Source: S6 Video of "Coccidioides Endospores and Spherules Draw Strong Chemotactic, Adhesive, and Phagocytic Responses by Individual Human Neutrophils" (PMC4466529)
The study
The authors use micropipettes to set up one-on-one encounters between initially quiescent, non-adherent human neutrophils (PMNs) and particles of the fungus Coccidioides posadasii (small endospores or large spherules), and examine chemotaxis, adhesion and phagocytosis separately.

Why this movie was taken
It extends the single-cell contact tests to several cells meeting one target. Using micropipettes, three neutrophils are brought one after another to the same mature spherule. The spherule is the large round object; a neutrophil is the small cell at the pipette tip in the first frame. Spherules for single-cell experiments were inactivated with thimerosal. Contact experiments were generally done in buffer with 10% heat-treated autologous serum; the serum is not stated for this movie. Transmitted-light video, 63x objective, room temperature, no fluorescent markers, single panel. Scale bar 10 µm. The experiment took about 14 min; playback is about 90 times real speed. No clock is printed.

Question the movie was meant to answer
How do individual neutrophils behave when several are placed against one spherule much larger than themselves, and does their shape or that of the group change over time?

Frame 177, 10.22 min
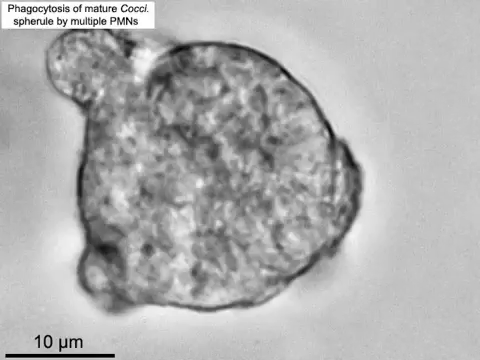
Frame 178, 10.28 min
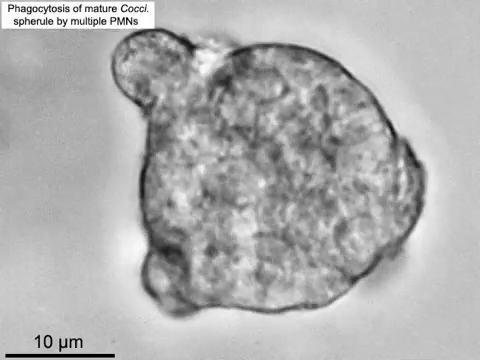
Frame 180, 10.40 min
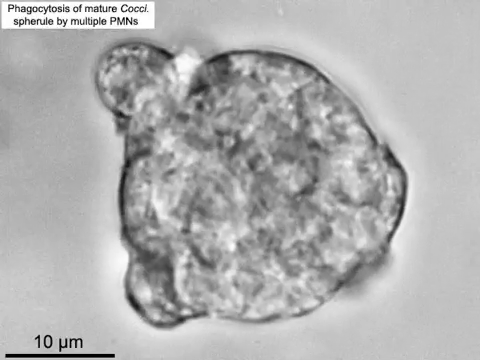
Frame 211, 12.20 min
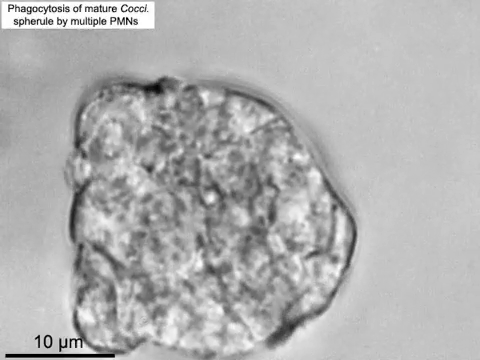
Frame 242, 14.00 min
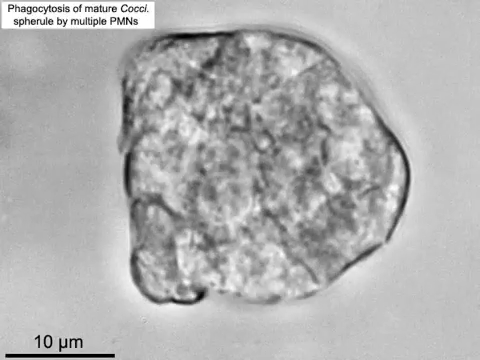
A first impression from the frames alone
Two neutrophil margins converge, then one stalls while the newer cell keeps creeping and a gap persists. The visible wall between the cells shortens from about 8 to 4 µm. The early step comes mostly from the second cell's side; after about 11 min that margin stays put while the third cell's still advances slowly. A remaining dark arc of wall is bounded by inward-curving lines at both cells. The older cell could be running short of membrane, cells could inhibit each other before contact, or filling could simply be slow. This bears on whether several neutrophils tile a large target or jointly seal it. The shortening is seen; the causes are inferred. Part of the early step coincides with focus change.

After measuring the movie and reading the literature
Second neutrophil pauses while the third keeps spreading
In one movie, the second of three white blood cells on a large fungal sphere holds both of its visible edges still for about three minutes while the third cell, added later, advances on both of its edges, so the bare strip between them narrows from the newer cell's side and is still open when the movie ends.

Three neutrophils met one mature spherule in turn. The first reader saw the bare wall between the second and third cells shrink from about 8 to 4 µm, first from the second cell's side and then from the third's. This rests on one pair in one optical plane. Cause cannot be tested here: there are no dyes, stacks or later frames.

The early step is not secure. It appears at a 70% darkness threshold and is absent at 80%, while interior texture is changing through roll or focus. What survives is a narrowing from about 6 to 4 µm after spherule-fixed registration. From frame 188 the second cell's near margin is static within about 0.5 µm, and the third cell's moves about 1.8 µm, with a wobble at a focus jump near frames 214-218.

Each cell's other margin gives a test of neighbour inhibition. Across thresholds, the second cell does not advance there either, though bare wall lies ahead; the third advances about 5 µm. So 2 of 2 margins of the older cell are static and 2 of 2 of the newer one advance. A pause caused only by the approaching third cell does not predict this.

I then measured contact arcs in the other movies. Two of four control cells show no sustained growth, including the lone cell in S4, so spreading can stop without a neighbour. But two of four speak against a fixed limit: the S3 cell creeps on, and the right cell in S5 pauses about 5 min and then grows. In the main movie the oldest cell still has an unsettled lamella (by eye). The second cell's pause may thus be temporary, and as it remains a thick dome there is no sign that it ran out of membrane.

The simplest reading is independent spreading at different stages. The paper plots single-cell area on spherules slowing towards about 300%, and neutrophils on IgG surfaces reach a contact-area plateau. Thin lamellae over the gap, later closure and a weak bias of the third cell away from the second are not excluded.

Fig 6B shows the final bare strip without comment; the passages read give no margin timing. What is new is a margin-by-margin description of one pair. Membrane shortage, joint sealing and inhibition are not shown.

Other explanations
Probabilities overlap where noted.
1. Inhibition between cells before contact (about 0.08). For: gap persists; cell 3 advances 1.8 µm towards cell 2 and about 5 µm away. Against: cell 2 is also static on its side away from cell 3; S4's lone cell shows no sustained growth. The near/far bias has n = 1 and may reflect initial contact geometry.
2. Focus or roll only: about 0.1 for the later finding, about 0.8 for the early cell-2 step. Against the former: cell 3's near margin moves in frames 201-212 while interior similarity is at least 0.98, and its far margin moves 5 µm.
3. Temporary pause, with filling resumed later (about 0.35; overlaps with the best explanation). For: S5 right cell and S3 resume or continue. The movie ends too early to test.
4. Local limit of wall or adhesion under cell 2 (about 0.1). Untested.
5. Thin lamella already over the gap (about 0.1). Untested; the paper needed stain to identify thinly spread cells.

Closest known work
Nearest: PMC4466529 (passages, figures and table opened), the same movie; reports multi-cell frustrated phagocytosis and the single-cell area plateau. PMC9455874 (passages opened): single neutrophils on flat IgG surfaces spread sigmoidally to a maximum contact area; differs in flat substrate and one cell. PMC5897098 (passages opened): macrophages only partly engulf long Candida hyphae, forming incompletely sealed phagosomes; differs in cell type and in having no gap between two cells. PMC7184738 and PMC5575107: search abstracts only, not opened. Left as new: only the margin-by-margin description of one pair. Two multi-cell queries returned no paper on the footprints of several phagocytes on one target; that is a limited search.

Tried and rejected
Polar circle fit on the main movie (residual about 20 px; not used). 50% and 65% thresholds and a bright-notch tracker (unstable). The 8 µm starting gap. My earlier by-eye claim that control footprints are simply constant: measurement supports it in 2 of 4 cells only, and it was narrowed. Control registration failed at S5 frames 108 and 180, four sampled S4 frames and ten sampled S3 frames; those were excluded. S3 is therefore weak. Control arcs include the pipette-held part and shift by 10-20 degrees with threshold.

